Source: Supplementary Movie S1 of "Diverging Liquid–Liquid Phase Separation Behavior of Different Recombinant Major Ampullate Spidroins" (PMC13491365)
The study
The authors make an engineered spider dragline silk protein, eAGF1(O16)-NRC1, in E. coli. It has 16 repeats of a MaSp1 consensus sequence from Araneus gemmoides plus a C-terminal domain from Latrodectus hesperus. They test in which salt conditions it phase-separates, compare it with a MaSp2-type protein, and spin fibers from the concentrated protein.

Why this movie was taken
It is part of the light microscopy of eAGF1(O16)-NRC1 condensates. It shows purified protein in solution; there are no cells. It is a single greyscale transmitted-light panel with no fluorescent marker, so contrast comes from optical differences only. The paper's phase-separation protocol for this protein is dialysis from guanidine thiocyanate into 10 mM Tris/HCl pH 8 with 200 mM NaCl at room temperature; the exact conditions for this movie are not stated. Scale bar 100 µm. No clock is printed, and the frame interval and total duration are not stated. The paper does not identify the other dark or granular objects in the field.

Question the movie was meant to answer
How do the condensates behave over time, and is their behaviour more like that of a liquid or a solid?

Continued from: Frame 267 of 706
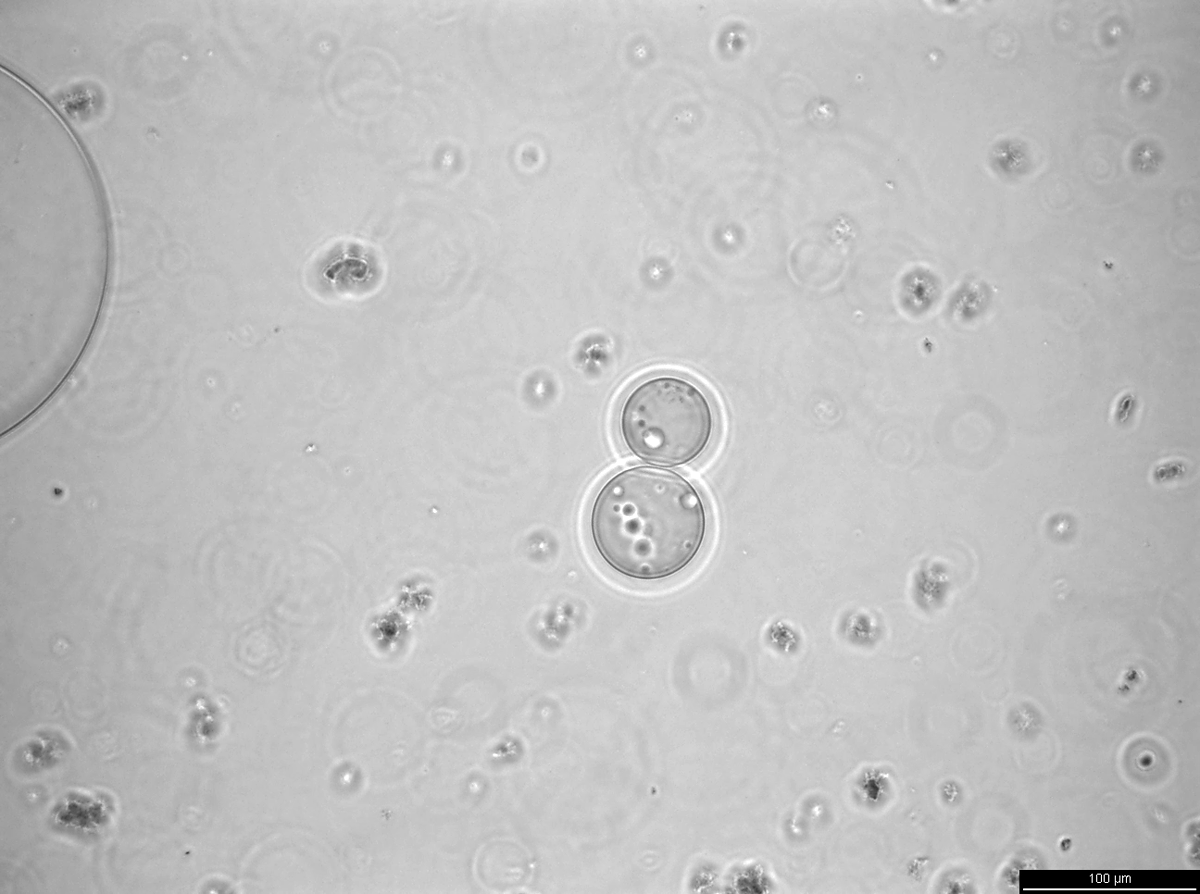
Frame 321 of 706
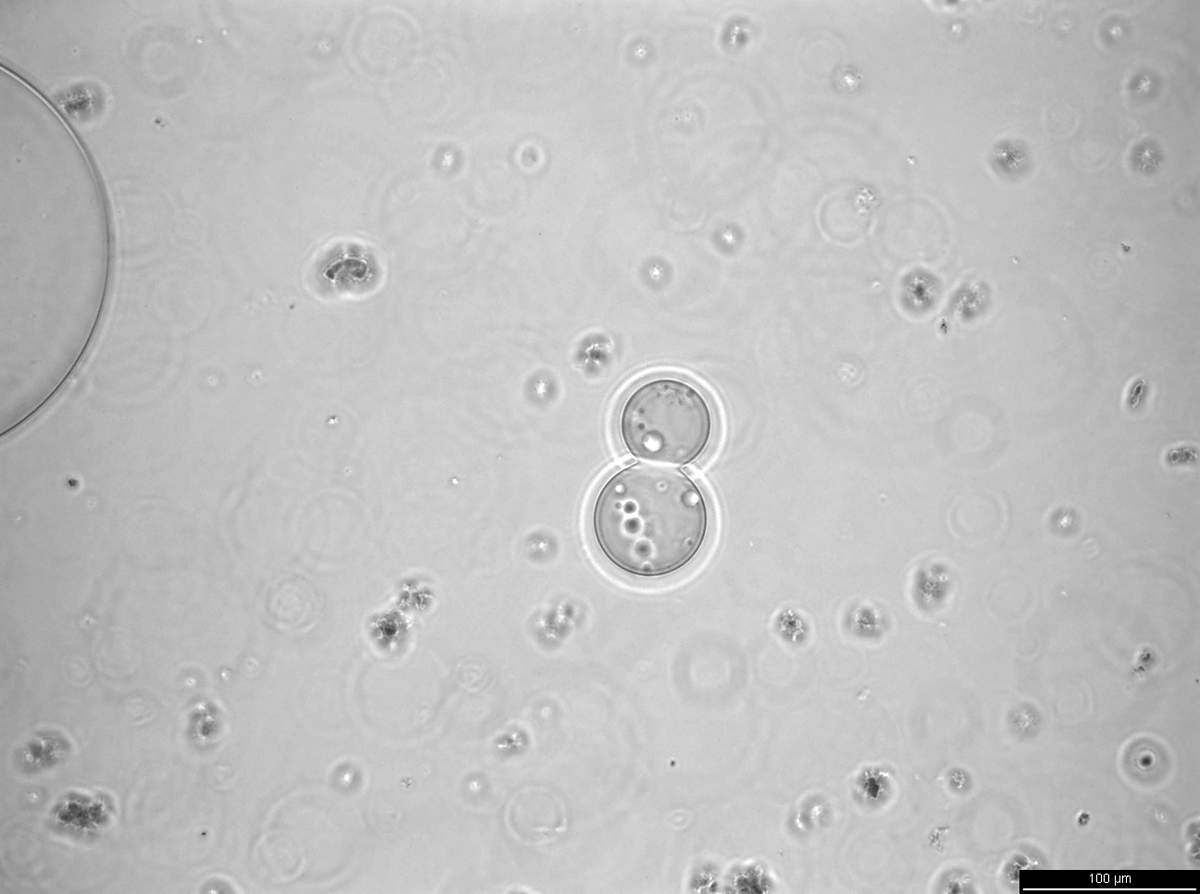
The two condensates have begun to coalesce. Their outlines came into apparent contact by about frame 285, and at about frames 313–317 the two facing arcs gave way to a neck, which is already about 25 µm wide. Their centres, after slowly approaching, move 2.5 µm closer within about 8 frames, as expected if interfacial tension is pulling the bodies together.

The wait after apparent contact, roughly 30 frames, may reflect drainage of the last dilute film between them, or a small offset in depth that had to close. Once the film ruptured, repeats from both droplets could exchange their weak contacts across the junction. This favours liquid-like behaviour and weakens my suggestion of gelled interfaces.

A bright band still crosses the neck, perhaps light refracted by its curved sides or a remnant of the interface, so a flattened, adhering contact is not excluded. The inclusions are not yet visibly mixing. The surrounding flow pulses and strengthens again around the time of fusion, but earlier, stronger flow did not fuse the pair, so a surge is not needed to explain it. Relaxation toward one sphere would settle the question.

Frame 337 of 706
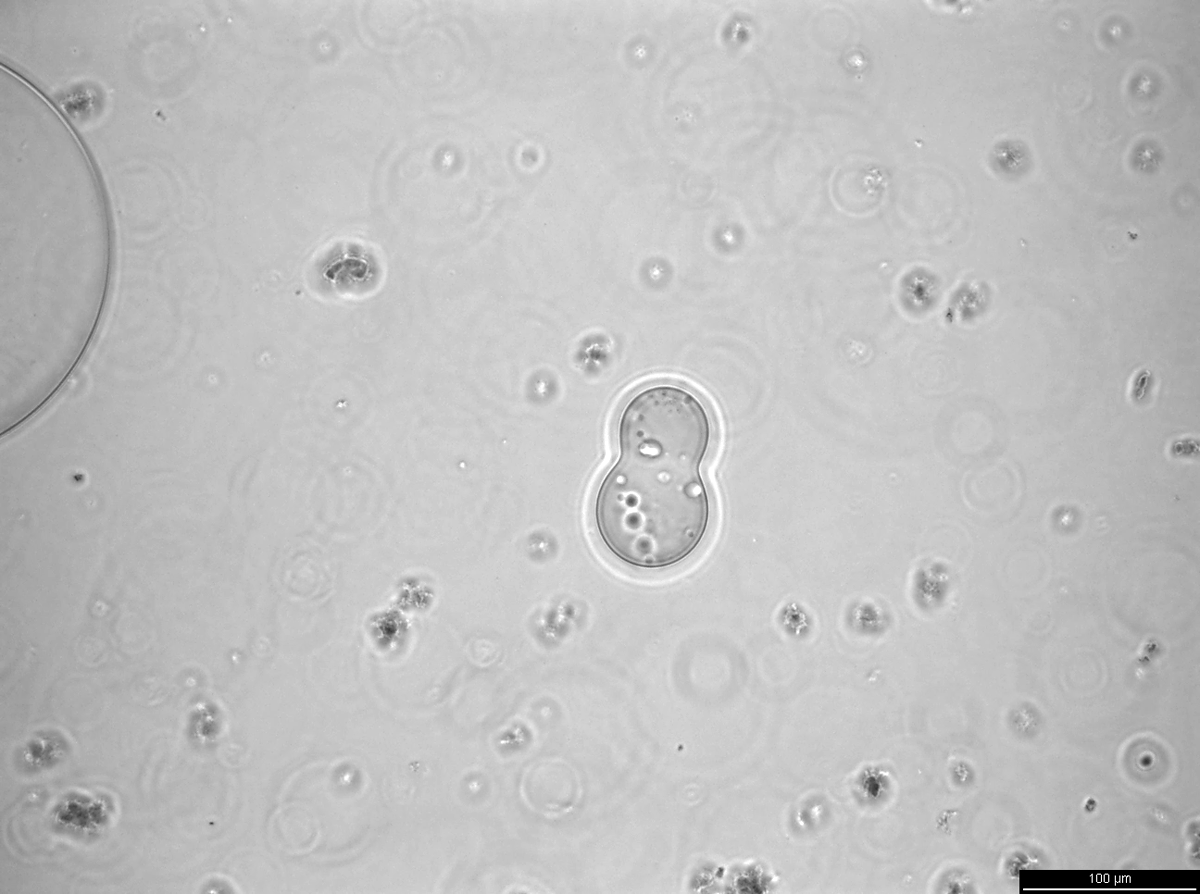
The merged condensate is flowing as a liquid: protein-rich phase moves into the neck as interfacial tension removes its sharply curved rim. The neck widens from about 26 to 46 µm, fast at first and then more slowly, as expected when its curvature and the driving pressure fall. Both outer ends draw inward, shortening the body from about 114 to 105 µm, and its outline is now continuous and smoothly waisted. The bright band across the neck has gone, which argues against my alternative of a flattened, adhering contact.

The inclusions near the junction flatten along the long axis and widen across it, as they should where protein-rich phase converges from both sides and spreads outward. Their deformation favours pockets of dilute phase over rigid bodies. Those farther away keep their arrangement, so the strain is concentrated near the neck and the contents have not mixed. Chains must be rearranging their contacts quickly enough to flow, though some elasticity remains possible until the waist disappears.

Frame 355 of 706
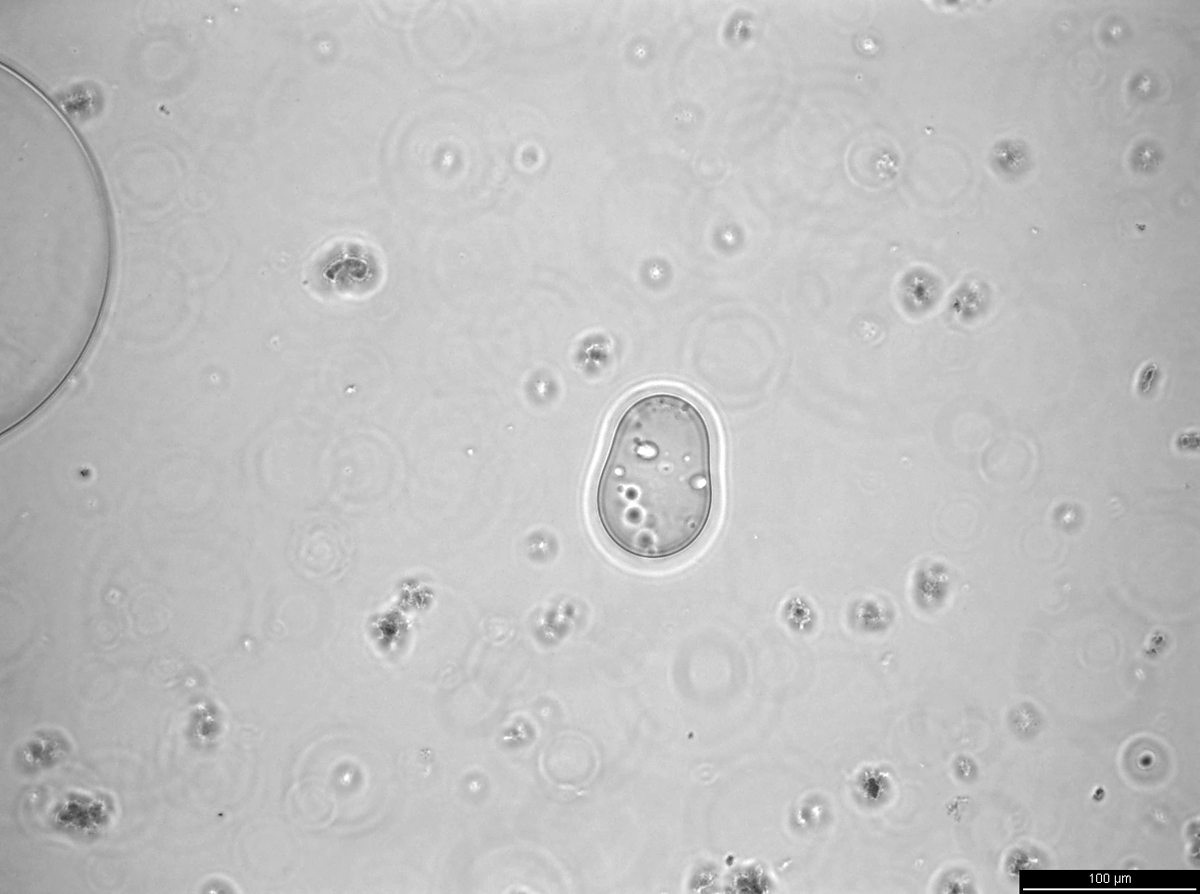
The merged condensate keeps relaxing toward one sphere, with interfacial tension now erasing the waist rather than filling a sharp neck. The waist broadens from about 46 to 56 µm and the body shortens by about 10 µm as both ends draw in, leaving a pear-shaped outline with only a slight hollow on one flank. The narrower end is the former smaller droplet, whose tighter curvature should give it the higher internal pressure. Continued shape change without arrest weakens the idea that elasticity holds the waist open.

Inclusions from the larger droplet move about 3–6 µm toward the old junction, while one at the flank moves outward with the boundary. This shows converging, orderly flow inside, without stirring. The large inclusion near the junction, earlier stretched crosswise, becomes rounder, as a fluid pocket would when straining eases. If volume is conserved, two spheres of 52 and 66 µm should end as one about 75 µm across.

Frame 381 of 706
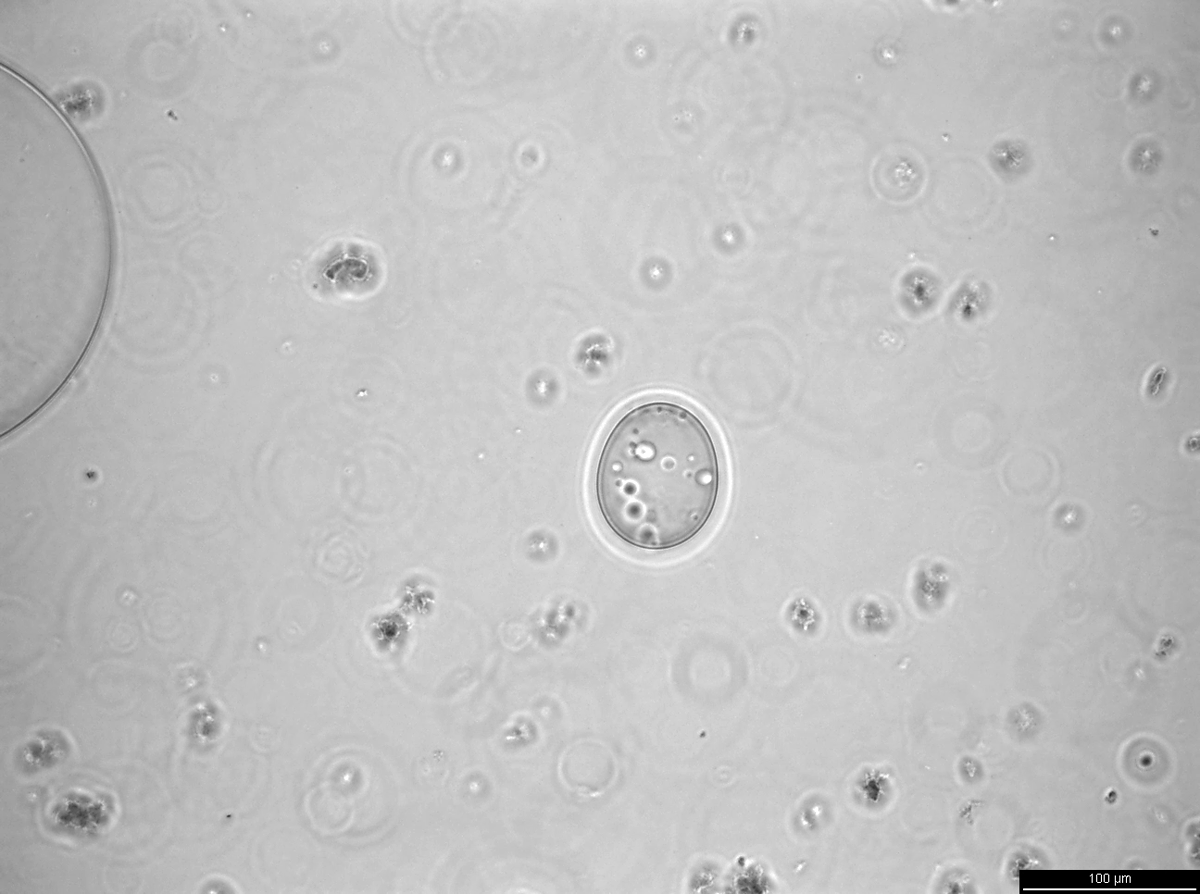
The merged condensate has lost its waist and is now a smooth, convex ovoid. Interfacial tension no longer fills a neck but pulls in a stretched drop. It shortens from about 95 to 85 µm and broadens only from about 66 to 70 µm, so its length-to-width ratio falls from about 1.4 to 1.2. The last hollow on its flank fills early, then shortening slows, as expected when curvature differences, and thus the driving pressure, fade. Its centre hardly moves while the dilute phase still drifts past, so drag is not reshaping it.

Inclusions near both ends move inward by about 3–4 µm and the flank inclusion moves outward by about 3 µm, tracing protein-rich phase from the tips to the equator. A small central inclusion, previously flattened, becomes a rounder ring, supporting a fluid pocket, though a focus change could contribute. The inclusions stay distinct, showing orderly flow rather than stirring. An ellipsoid of these dimensions holds the volume of a roughly 75 µm sphere, matching the prediction.

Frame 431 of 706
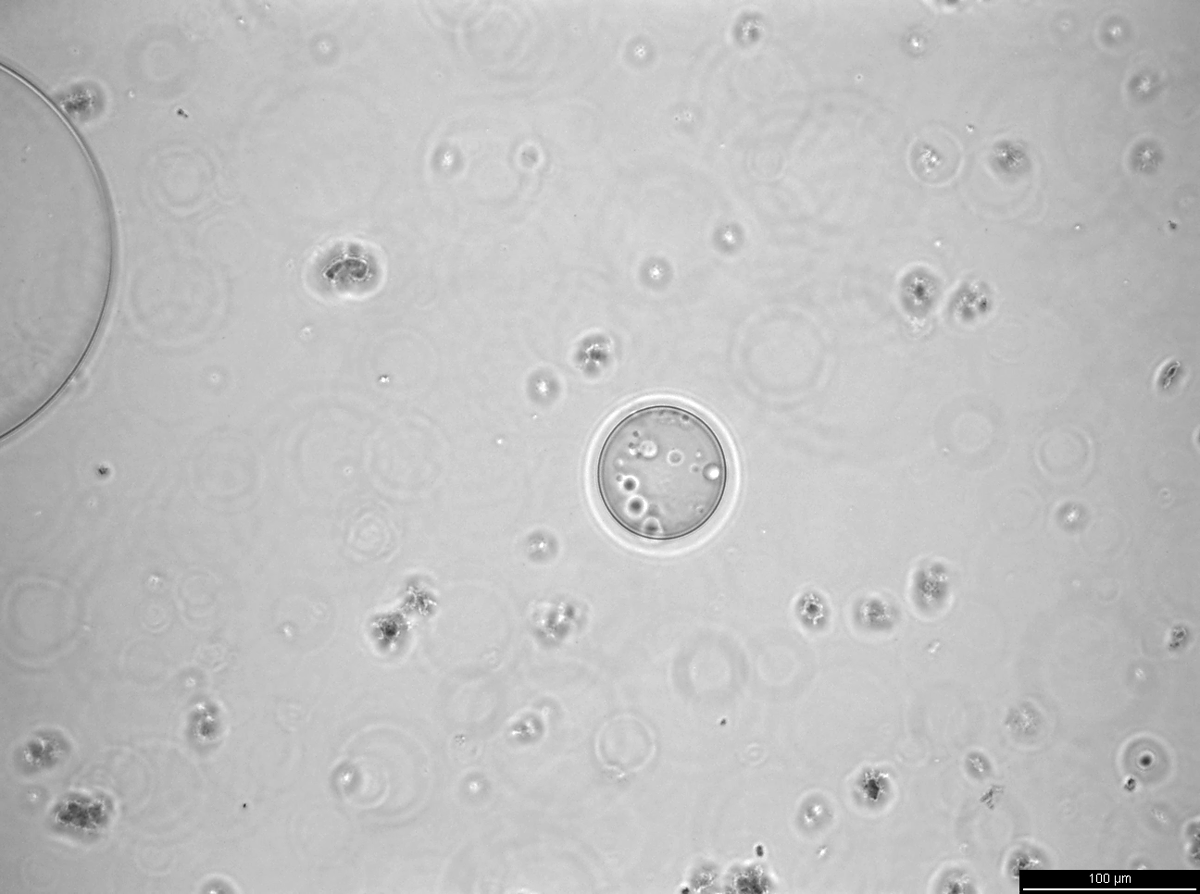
The merged condensate has almost finished relaxing into a sphere, as a liquid should. Its length falls from about 85 to 78 µm and its width grows from about 70 to 75 µm, so the ratio drops from about 1.2 to 1.04, with most of the change in the first half. The excess over a circle shrinks about fivefold in 50 frames, after halving over the previous 26. If frames are evenly spaced, this fits a roughly exponential decay with a constant near 30 frames, in which interfacial tension works against viscosity. A gel with appreciable stiffness would be expected to stop at a stretched shape, although weak elasticity cannot be excluded.

The volume corresponds to a sphere about 75 µm across, matching the prediction. Relative to the centre, the lower inclusions move about 2 µm inward while flank inclusions move outward, and they remain unmixed. One large inclusion dims to a ring, probably through a focus change. The condensate also drifts about 3 µm with the flow, so it is not firmly anchored.

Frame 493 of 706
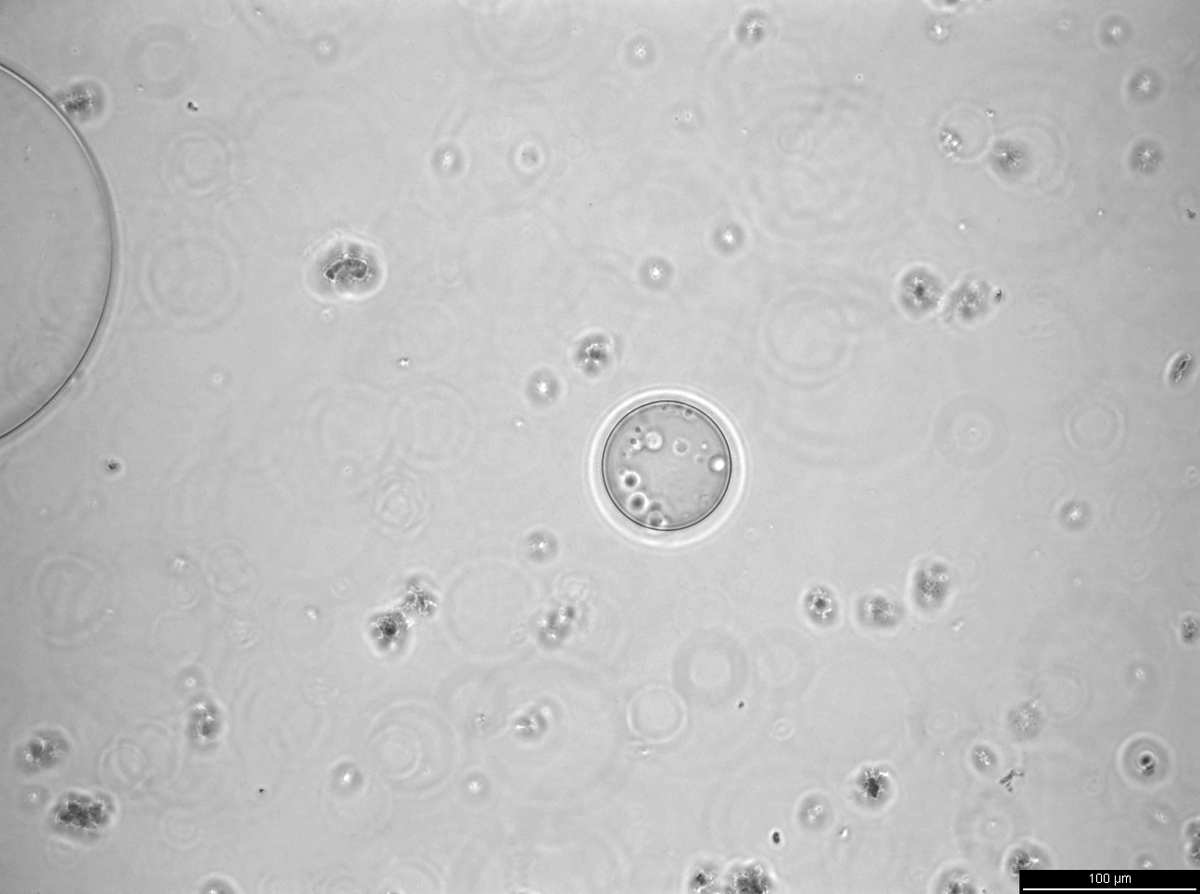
The condensate has finished rounding up, which is the liquid-like end point. Its length-to-width ratio falls from about 1.04 to within a percent or so of 1, mostly in the first third of the interval, and it then stays smooth at about 75 µm. That matches the volume of the two starting droplets. With curvature now even, interfacial tension has no shape difference left to drive flow. No arrested elongation remains to suggest a stiff network, although these frames cannot exclude elasticity that relaxes faster than the rounding.

The sphere drifts about 5 µm with the dilute phase while rods advance about 13 µm and many clumps stay put, as expected for drag on a loosely held body. Inside, the central and flank inclusions advance slightly more than the lower ones, by about 2–4 µm. This could reflect rolling near a surface or weak internal circulation, with inclusions at different depths. They remain separate, so shape relaxation did not require the contents to mix thoroughly.

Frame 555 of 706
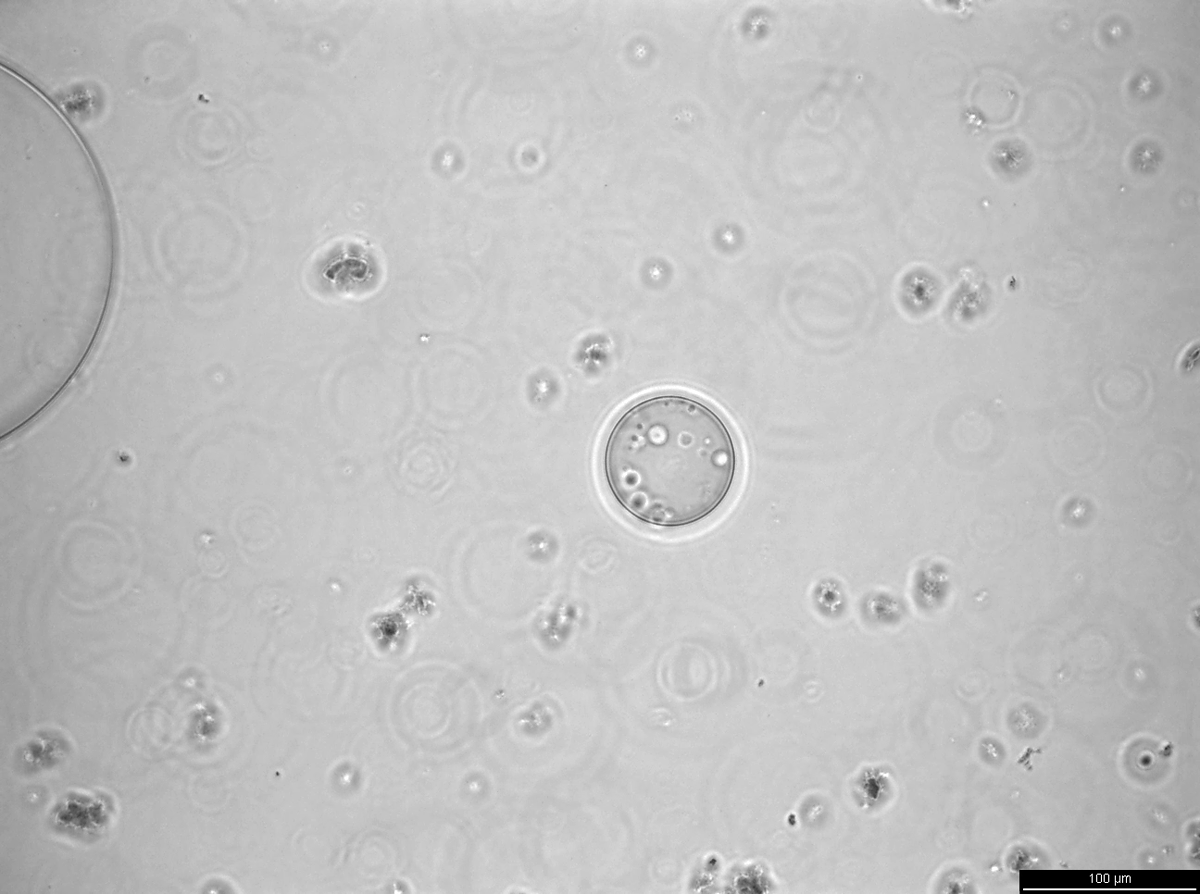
The condensate holds its rounded state: it stays smooth and circular at about 75 µm, so interfacial tension has no shape difference left to drive flow. It neither swells nor shrinks measurably, suggesting little net exchange of protein with the dilute phase over this interval.

What still moves it is drag. The flow weakens, then picks up after about frame 534, and the condensate then drifts about twice as fast as before, covering half of its roughly 3 µm advance in the last 20 frames. Freely suspended particles travel about 8–18 µm, while several clumps stay fixed.

The inclusions again move unequally along the drift: the central and upper ones by about 4–5 µm, the lower ones by only 1–2 µm. Shape relaxation can no longer explain this. If they lie at different depths, the droplet may be rolling slowly near a surface, or external shear may be driving weak circulation inside it. A solid sphere can also roll, so the evidence for liquidity remains the earlier fusion and rounding. The inclusions have not visibly merged.

